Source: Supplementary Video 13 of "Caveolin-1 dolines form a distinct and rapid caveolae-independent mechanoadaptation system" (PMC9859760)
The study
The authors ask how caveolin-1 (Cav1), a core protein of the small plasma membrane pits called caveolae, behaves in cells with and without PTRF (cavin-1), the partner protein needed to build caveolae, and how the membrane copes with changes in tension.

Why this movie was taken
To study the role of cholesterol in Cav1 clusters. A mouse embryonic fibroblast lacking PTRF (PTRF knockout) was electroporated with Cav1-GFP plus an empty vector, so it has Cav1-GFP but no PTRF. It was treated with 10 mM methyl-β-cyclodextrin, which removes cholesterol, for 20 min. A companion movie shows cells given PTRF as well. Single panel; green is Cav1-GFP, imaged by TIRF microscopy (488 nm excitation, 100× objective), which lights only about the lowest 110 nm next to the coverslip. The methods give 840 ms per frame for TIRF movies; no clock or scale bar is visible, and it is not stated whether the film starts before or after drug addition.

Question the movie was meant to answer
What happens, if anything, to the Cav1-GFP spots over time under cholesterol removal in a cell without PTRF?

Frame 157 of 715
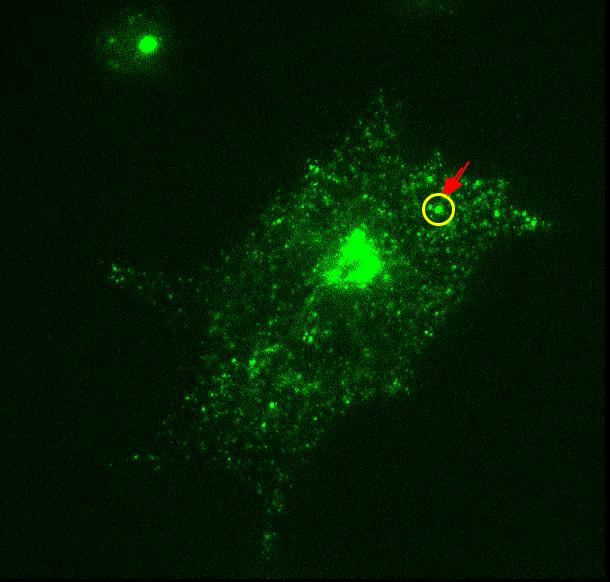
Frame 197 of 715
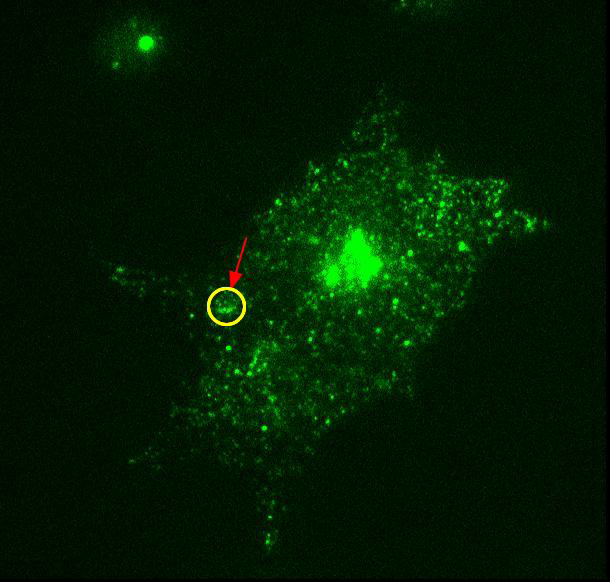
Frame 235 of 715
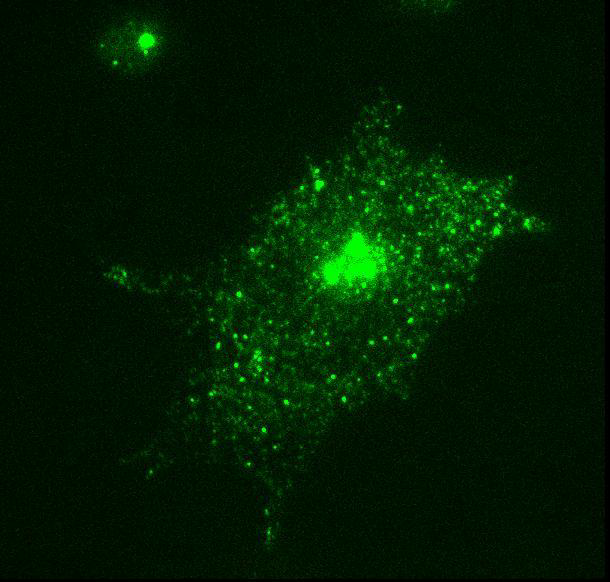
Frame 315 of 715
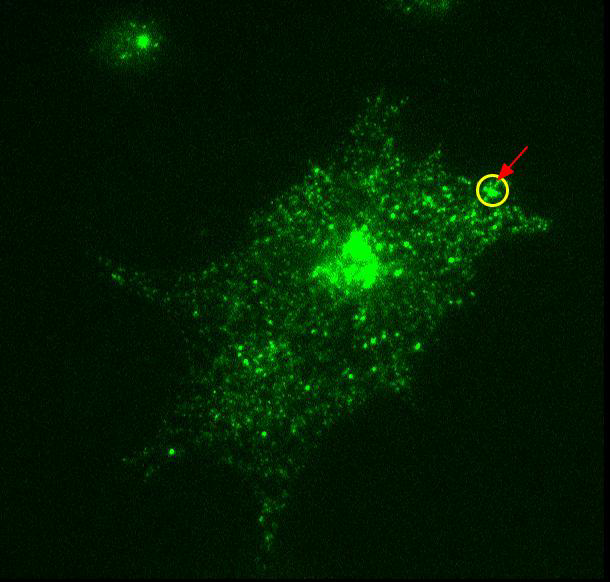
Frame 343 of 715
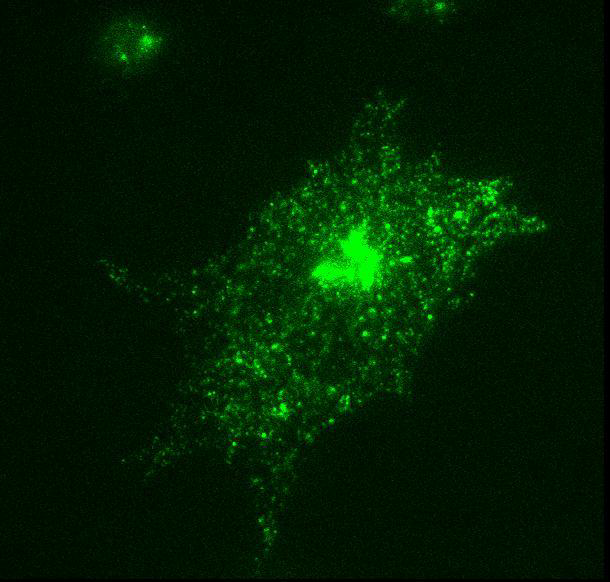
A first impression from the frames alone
The signal gain at opening may be too large for one caveola-sized pit flattening. The notes measured gains from about 70% to a doubling at several openings, and up to threefold in the summary. The GFP is on the cytosolic side of Cav1, so luminal pH release should not cause this. Inference from a simple calculation: take an evenly coated sphere touching the membrane, a 110 nm decay and no Cav1 gained or lost. Complete flattening then gives about 1.35-fold for a 70 nm sphere, about twofold for 175 nm and about threefold for 310 nm. The larger gains would need carriers, multi-lobed structures or pits well beyond one caveola, or bodies that start above the membrane. Loss of GFP self-quenching on spreading is a rival. Clipped centres make the gains approximate.

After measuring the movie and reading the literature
Some splitting caveolin spots arrive, then brighten twofold
Of eight caveolin spots that the authors circled as breaking up in two films, four were seen to arrive before opening and three of those about doubled in brightness as they spread, which fits carriers merging with the cell surface, although fusion itself was not tested and brightness alone cannot settle their size.

When Cav1-GFP bodies in this PTRF-lacking, cyclodextrin-treated cell open, does the light they gain exceed what a flattening caveola could give? Three things that would settle it could not be tested: fusion, starting height and GFP quenching. No usable drug-free control exists either.

The openings are real: a compact body becomes, in seconds, a patch of separate spots. The authors circled six here and two in Video 14. Their circles contaminate wide apertures. With overlay-free, time-averaged images, A gains about 2.1-fold and C about 2.2-fold; the second Video 14 event gains about 2.2-fold with little clipping. That is 3 of 8. B and E read higher only because second bodies brighten or enter. D and F give 1.0-1.7, and the first Video 14 event rises gradually. So 'about twofold in some' stands; 'threefold' does not. Even for A and C the number is approximate: free-width fits give larger starting signals and so smaller gains.

The reader's arithmetic is right: 1.35-fold for an attached 70 nm sphere, about 2.2-fold for 200 nm. But size does not follow. A 70 nm sphere starting 50 nm above the membrane also gives 2.1-fold, and without PTRF a single caveola was never the paper's proposal. A large attached doline fits equally well.

History helps more than brightness. In 4 of 8 events the body is seen to arrive, wait and then open: A arrives at about f109-117, B at f159-161, C settles at f243, and the Video 14 body appears at f339-341 and bursts at f371. In the other four, arrival was not seen; E and F were in place from the start of the measured windows, which suits the paper's in-place reading. For the four arrivals I put about 60% on fusing carriers and 25% on large surface dolines. A surface cluster that moves sideways is not excluded.

The paper shows these events in Fig. 7c and reads them as tension-driven splitting. I found no gain at splitting, arrival or fusion alternative in the passages read. Docking and fusion of Cav1 carriers are already cited in PMC3531403, and Golgi-to-surface carriers in PMC4921483. What is left as new is narrow: some published splitting events follow an arrival and about double in signal. Untreated Videos 11 and 12 are too sparse to say whether the drug matters. Decisive tests are unclipped two-angle TIRF, a pH-sensitive outer-side tag, and tracing every splitting body to its origin.

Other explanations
1. Large surface doline splitting and flattening in place, as the paper says (about 25%). For: an attached 200 nm sphere also gives about 2.2x; E and F were in place throughout the measured window. Against: A, B, C and one Video 14 body arrive first.
2. One attached caveola-sized pit (about 3% for A and C). Predicted 1.35x at 110 nm and 1.58x at 70 nm decay, below A and C but compatible with D and F. The cell also lacks PTRF.
3. Loss of GFP self-quenching (under 10% as main cause; may contribute). Not testable here.
4. Extra puncta or a second body in the aperture: seen in B and E, probable in D; A has a small neighbour counted before and after. C has none evident.
5. Clipping and overlay leakage: leakage is real in wide apertures. Clipping widens the error on A and C; the Video 14 event is the least clipped.
6. Lateral clustering then dispersal: does not by itself predict a total gain.

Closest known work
Nearest opened: PMC3531403 (opened, passages): Cav1 carriers, exocyst and delivery; cites TIRF kiss-and-run of caveolae and docking and fusion of Cav1 carriers. Same kind of event; no intensity gain, PTRF knockout or cyclodextrin.
PMC4921483 (opened, passages): reviews Hayer 2010, with 70S Cav1 scaffolds formed in the Golgi and carried in cholesterol-rich membranes to the surface; warns of Cav1-GFP overexpression artefacts. Same route; no bursts.
PMC9859760 (opened, source): same events, read as surface splitting.
PMC5525284 (opened, passages): TIRF model of vesicle fusion with gradual release and lateral diffusion; other cargo, pH-sensitive probe in part.
PMC7239661 (abstract only, not opened): lipids control caveolae scission and surface connection.
Hayer 2010 Traffic: not found in the search, not opened.
Left as new: that 4 of 8 events published as splitting are preceded by arrival, and 3 of those about double in total signal.

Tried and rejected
Full-circle apertures (overlay leakage). Frame-wise annulus gains (unstable background). Threefold in B and E (second bodies). D as a clean opening. F as a doubling (1.4-1.6). First Video 14 event as a clean burst. An automatic detector put A, C, D and E in its top 8 of 427 hits but missed B and F in the printed top 26, and most hits were passing or meeting spots; so it gives no rate, and no hits in untreated movies is not a negative. Pixel size is not stated, so spread was not converted to carrier size. A first fitting script failed and was rerun.

